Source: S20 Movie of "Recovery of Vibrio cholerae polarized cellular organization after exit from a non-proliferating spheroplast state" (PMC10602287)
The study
The authors turn the normally rod-shaped bacterium V. cholerae into non-proliferating spherical cells (spheroplasts) with L-arabinose, wash the L-arabinose out, and film single cells afterwards to study cell shape, cell-wall synthesis, division proteins and chromosomes.

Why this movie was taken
It is one of a set following division proteins after L-arabinose removal. Strain EGV9 (N16961 derivative) makes YGFP-FtsI, a functional fluorescent fusion to FtsI, the cell-division peptidoglycan synthase, from the E. coli lacZ promoter in addition to the wild-type copy. No antibiotic is mentioned. Cells are on M9 minimal medium agarose pads at 30°C. Three unlabelled panels: left, bright-field (reconstructed from a 32-image focal stack); middle, YGFP-FtsI in green (single focal plane); right, apparently a merge of the two, with blue probably the bright-field image (unsure). One frame every 5 min, 68 frames, about 335 min in total if none are missing; no clock is printed. Scale not given.

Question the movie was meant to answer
Where is FtsI in the cell over time after L-arabinose removal, and how does its location relate to any changes in cell shape?

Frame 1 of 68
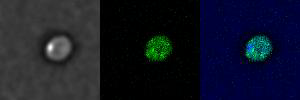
Spheroplasts like this one test whether a *Vibrio cholerae* cell that has lost its rod shape can place its division machinery and rebuild a normal body. Normally, a peptidoglycan wall between the inner and outer membranes maintains the curved rod. In rod-shaped bacteria such as *E. coli*, FtsZ marks midcell and recruits the divisome, where FtsI, anchored in the inner membrane, crosslinks new septal peptidoglycan in partnership with FtsW. L-arabinose turned this cell into a non-proliferating sphere; with the sugar washed out, the question is whether FtsI gathers at a site, and whether that comes before, during or after any change in shape.

The cell is now a single, nearly round body with no constriction or protrusion, so it has no obvious long axis or midcell. YGFP-FtsI is spread in a grainy pattern across the cell, slightly stronger on one side, with no ring or band, so no divisome is evident in this focal plane. A smooth membrane rim is not resolved either, probably because of noise and out-of-focus membrane. One edge of the cell is strongly refractile in bright-field, perhaps from locally dense cytoplasm or uneven envelope; FtsI is not clearly enriched there.

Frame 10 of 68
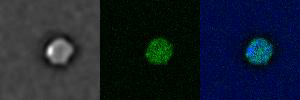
The spheroplast is losing its smooth roundness within 45 minutes of filming, while FtsI stays dispersed. The envelope first flattens and forms blunt corners on the side facing away from the refractile spot, then more corners appear along an adjacent edge, giving a roughly polygonal cell by frame 10. The spot stays at the same edge, so simple in-plane rolling is unlikely to explain this.

Turgor would round out a uniformly yielding envelope, so the corners suggest that some patches now yield or grow more than others. Probably the cell is inserting peptidoglycan unevenly as synthesis resumes, but local wall weakness or a partial loss of turgor could look similar, and the cell has not clearly enlarged.

YGFP-FtsI still fills the cell's projection without a persistent band or focus at the corners. This early deformation therefore precedes any visible FtsI assembly, pointing tentatively to wall synthesis outside the divisome. The fainter signal could reflect bleaching or altered display contrast rather than FtsI loss.

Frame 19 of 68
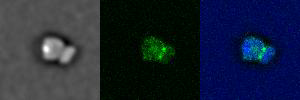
The spheroplast now has a polarity and a probable division site: a cleft splits it into a large lobe, which keeps the refractile spot, and a smaller one, with YGFP-FtsI concentrated at the junction. One flank is indented by about 65–70 min, the opposite flank draws in, and the waist deepens sharply between 80 and 90 min as the cell lengthens across it.

FtsI gathers at the waist in stages. From 65 to 80 min it is only loosely enriched across the middle of the cell, little above the earlier unevenness apart from a brief bright patch at 70 min. By 85 min it has tightened into two foci at the junction, which strengthen by 90 min and could be opposite sides of a ring cut by the focal plane, or separate patches. The first notch therefore appears with the loose belt, and before compact FtsI; unlabelled wild-type FtsI could hide an earlier divisome. Uneven outgrowth probably helped shape that notch; the rapid deepening as FtsI condenses fits septal synthesis by FtsW–FtsI. The lobes still touch, so completed cytokinesis cannot be claimed, and the unequal split suggests midcell placement is imperfect in this irregular body.

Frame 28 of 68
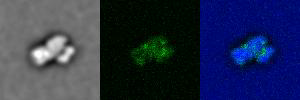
The spheroplast is resuming growth and dividing the same irregular body again. The old junction opens into a dark gap as its two FtsI foci merge into one strong focus, brightest at 95 min, which then weakens. This fits septal closure followed by divisome disassembly, though bleaching may contribute and bright-field cannot prove the cytoplasms have separated.

The large lobe's refractile end flares from about 105 min into two blunt horns around a shallow recess and pushes outward, turning a compact body into an elongated one. A second constriction marks this end off by 130 min and indents both flanks by 135 min. A YGFP-FtsI focus lies at the new notch at 130 min, too nearly together with the indentation to say which came first; it supports a true division site better than the first notch did.

The small lobe is narrow and rod-like, and it pinches at its middle from about 120 min. FtsI signal lies near that waist but also near the old junction, so its assignment is uncertain. Narrowing probably gives each lobe an axis along which segregating chromosomes can place FtsZ; in *V. cholerae* rods the main regulator is the DNA-bound inhibitor SlmA rather than Min [PMC5353653].

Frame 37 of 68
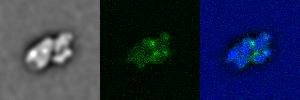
The division site between the refractile lobe and the middle lobe now matures and probably completes septation. The neck is already narrow at 150 min with a single strong YGFP-FtsI focus on it. FtsI then intensifies and spreads into a short band across the junction at 165–170 min, as expected for a divisome ring or septal disc seen edge-on. By 175 min the band has broken into two weaker foci, and by 180 min a dark line separates the lobes. Signal elsewhere in the cell persists, so this rapid local loss fits divisome disassembly better than bleaching, although focus drift could contribute.

The refractile lobe broadens while attached, then from about 165–170 min a pale recess opens in its end away from its sisters, leaving a forked cell body by 180 min. FtsI does not gather there, so this is not septation. The two tips barely advance while the recess appears, so cytoplasm seems to give way inside an envelope that stays rounded. In other cells of this study carrying a periplasmic marker (S2 movie), a similar recess is filled with periplasm, which is the likeliest reading here, although nothing labels it. The small lobe's waist barely deepens, leaving its division unproven.

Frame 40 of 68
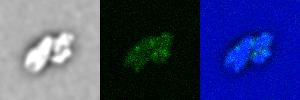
The large lobe is now growing around the pale recess at its far end, probably enclosing a pocket of periplasm. Between 180 and 195 min the two arms extend and draw together, and the lobe lengthens by about a seventh, so outgrowth contributes to closing the outline. YGFP-FtsI, which sits in the inner membrane, follows both arms and is sparse between them, as expected if the pocket lies outside that membrane. In cells of this study with a periplasmic marker (S2 movie), such a notch closes into a dark round pocket that holds the marker. Here the identity of the pocket remains an inference, and its apparent size is unreliable by 195 min because the bright-field image is partly saturated.

At the junction with its sisters, one FtsI focus fades and the dark gap persists, which supports divisome disassembly after septation. A second, weakening focus remains on the sister side, and another signal sits where the two smaller lobes meet, staying patchy through 195 min. FtsI may be shifting to that site, but no band forms and no notch deepens there, so active constriction is unproven.

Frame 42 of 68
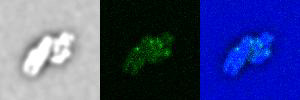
The large lobe now behaves like a growing rod and may be choosing its own next division site. Between 195 and 205 min its far end pushes outward while its width barely changes, continuing the lengthening of the previous interval, probably by side-wall synthesis under turgor. The pale pocket is now almost ringed by the cell body; whether it truly shrinks cannot be judged, because saturated bright-field hides its edges.

A YGFP-FtsI focus persists on one flank near the lobe's mid-length through all three time points and is compact by 205 min. It sits where the outline already has a shallow shoulder, so again shape does not clearly follow FtsI. With no matching focus on the opposite flank, this could be an early or tilted divisome, or a transient cluster.

FtsI at the pole facing the sisters brightens again, so disassembly there is not complete. In the middle lobe, a new FtsI streak appears by 205 min where its narrow inner arm joins the outer part, a possible new division site. No narrowing is resolved there yet, and FtsI elsewhere in the smaller lobes stays patchy.

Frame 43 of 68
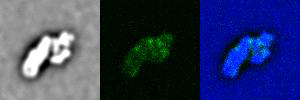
The large lobe keeps lengthening during these five minutes, but its candidate division site neither matures nor clearly disappears. At 210 min YGFP-FtsI is still enriched on the same flank beside the shallow shoulder, but it is weaker and more spread out than the compact focus at 205 min. No partner focus or band crosses to the opposite flank, and the notch does not clearly deepen. This could be a divisome still assembling, with FtsI exchanging or moving through the membrane, or simply the focus slipping slightly out of the imaging plane; active septal synthesis is not shown.

The far end advances at much the same rate as before, in both the cell outline and the FtsI signal, so elongation does not pause while FtsI fluctuates at the flank. FtsI also remains at the pole facing the sisters, consistent with incomplete divisome disassembly there or signal from the adjoining sister. In the middle lobe, FtsI stays at the neck between the inner arm and the outer part, making that site more than a one-frame flicker; the sharper dark gaps partly reflect altered bright-field contrast, so they are not evidence of further separation.

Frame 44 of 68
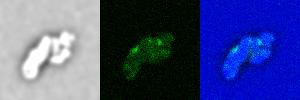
The large lobe is again concentrating FtsI at its candidate division site, so the weakening at 210 min did not mean the site had been abandoned. By 215 min YGFP-FtsI forms a compact, bright focus on the same flank, beside the shallow shoulder near mid-length. Its return there, as at 205 min, favours an anchored divisome over a randomly drifting cluster, and FtsZ probably marks the site. The focus is still one-sided and the outline does not clearly narrow, so FtsI is in place before any resolved deepening here, though the shoulder itself came earlier.

FtsI at the pole facing the sisters fades as this focus sharpens, which fits late disassembly of the old divisome and perhaps reuse of its FtsI. In the middle lobe, the FtsI seen since 205 min at the neck between the inner arm and the outer part also strengthens into one distinct focus, so a second divisome is probably assembling there. A shift in focal plane could sharpen both foci at once, and neither yet shows active constriction.

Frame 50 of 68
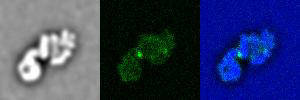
The large lobe is now dividing at the site its FtsI marked, and here FtsI clearly precedes the deep constriction. The flank focus persists from 215 to 230 min while the lobe bends there and a cleft opens on the opposite side. YGFP-FtsI then moves inward with the narrowing neck, lies across it at 240 min and is a single bright focus by 245 min. This fits a divisome closing its septum, with FtsW–FtsI building the new poles; the bend suggests uneven ingrowth or daughters pushing apart. FtsI has not dispersed, so septation is probably late but unproven.

The outer daughter, recently rod-like, swells into a bulb from about 230 min around a dark central spot, so its rod recovery was not stable. The spot continues the pocket enclosed at this end since about 195 min, so it is probably trapped periplasm. Weak side wall or poor width control could explain the swelling, and the pocket itself may take up room.

The middle lobe probably divides too. The FtsI focus at its inner neck peaks at 220 min and fades by 235 min as a groove opens exactly there, separating the inner arm from the outer part.

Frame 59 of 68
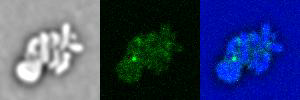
The outer daughter is partitioning again while its rounded end swells. Its earlier neck keeps a strong FtsI focus to about 260 min; then the arched part of this daughter slides alongside the inner rod, carrying the focus with its tip, and a dark gap opens between them. Such sliding suggests the two are already separate, so that septation has probably finished. The focus weakens by 290 min but has not gone, so FtsI leaves the new pole slowly.

The probable periplasmic pocket meanwhile shifts from the bulb to one flank, between bulb and arched part, by 255–260 min. A shoulder sets the bulb off there by 270 min, where YGFP-FtsI is only faint. A clear focus forms at 275 min and is single and bright by 290 min. Shape therefore again leads visible FtsI, perhaps because the recess or the step in width helps place FtsZ. The bulb enlarges, so growth continues without good width control.

In the smaller lobes, a focus at 260–275 min coincides with a gap opening across one narrow body, and another at 270–285 min lies where two outer rods splay apart. Both fade by 290 min as the rods lengthen, so division is likely at both.

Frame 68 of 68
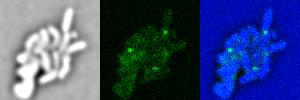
The swollen outer daughter repeats the founding spheroplast's recovery. It becomes angular by about 305 min, forks briefly at its tip around 310 min, then lengthens and is deeply indented on one flank by 330–335 min. FtsI stays dispersed through this remodelling, with none at the new indentation, so localized wall growth outside the divisome is again more likely than septation. At its inner junction the FtsI focus broadens from 300 min into an uneven patch that lasts to about 320 min and then splits into smaller foci, without a clear septal gap, leaving that division unproven.

The arched rod pinches off a knob from 310 min, and an FtsI focus appears at this waist at 330–335 min; a second focus nearby, beside the inner rod, is bright only at 330 min. At 335 min foci also mark a narrowing on the long outer rod and the angled junction of two smaller rods. The waist, narrowing and angled junction look like new division sites, though the last two are clear only in this final frame.

The outer rods lengthen at nearly constant width, so width control has largely returned in these descendants. Overall, shape often changed before compact FtsI, but FtsI preceded the deep constriction at least once: irregular remodelling probably creates axes where divisomes then assemble.

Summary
FtsI builds septal peptidoglycan within the divisome, while wall synthesis elsewhere shapes and lengthens the cell. The spheroplast began round, with YGFP-FtsI dispersed (0 min), and became angular by 45 min without visible FtsI assembly. A first notch at 65–70 min came with a loose medial FtsI belt, which tightened into two foci by 85 min as the cleft deepened (80–90 min). A second constriction carried FtsI from 130 min; the signal formed a band at 165–170 min and broke up by 175 min as a gap appeared, so septation probably finished. The large lobe then grew around a pale end pocket, probably periplasm, became rod-like, gathered FtsI on one flank around 205–215 min, and constricted there by 240–245 min. The middle lobe probably divided at its own FtsI focus between 215 and 235 min. The large lobe's outer daughter swelled from about 230 min, became angular again by 305 min and then lengthened. The smaller lobes produced narrow rods. By 335 min the original sphere had become a crowded microcolony of rods and misshapen cells, with bright FtsI foci at a few probable division sites. Growth and division had therefore resumed before shape control was uniformly restored.

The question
The movie answers this partly. FtsI is dispersed in the sphere (frame 1) and during early deformation (through frame 10), forms a loose belt as the first notch appears (frames 14–17), then concentrates at deep constrictions (frames 18–20, 28 and 34–35) and usually fades once lobes separate, sometimes slowly (frames 54–60). Early outline changes preceded visible FtsI enrichment, and at the second notch the two appeared together (frame 27). In the large lobe, a shallow shoulder was already present, but FtsI persisted there (frames 42–44) before the deep constriction (frames 49–50). FtsI thus tracks probable septation rather than every indentation. This fits normal *V. cholerae* rods, where late division proteins reach midcell only shortly before septation [PMC5353653]. One lineage, a single focal plane, 5-min sampling and unlabelled wild-type FtsI prevent a firm order or proof of cause, and the movie cannot prove cytoplasmic separation.

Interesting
1. Most descendants became fairly uniform rods, while the outer descendant of the refractile lobe stayed misshapen (frame 68). Old, damaged envelope may be inherited unequally. Confidence is low to moderate, from one lineage. Pulse-chase labelling with fluorescent D-amino acids across many lineages would test whether old wall predicts bad shape.

2. The large lobe's forked end closed over a pale pocket by about 195–205 min, and the pocket stayed in its outer daughter until it reached the flank at 255–260 min, where a new shoulder and later an FtsI focus formed. In other cells of this study, similar pockets hold a periplasmic marker (S2 movie). Confidence is moderate that it is enclosed periplasm, and low that it guides the next division site. A periplasmic marker imaged together with YGFP-FtsI would test both.

3. A rod-like daughter swelled from about 230 min and later became angular, resembling the founder. Width control may be unstable, perhaps from uneven MreB or elongasome activity, local wall weakness or the enclosed pocket. The swelling is fairly certain, its cause is not. Imaging MreB with wall-synthesis probes, and measuring cell volume, would separate misdirected growth from passive bulging.

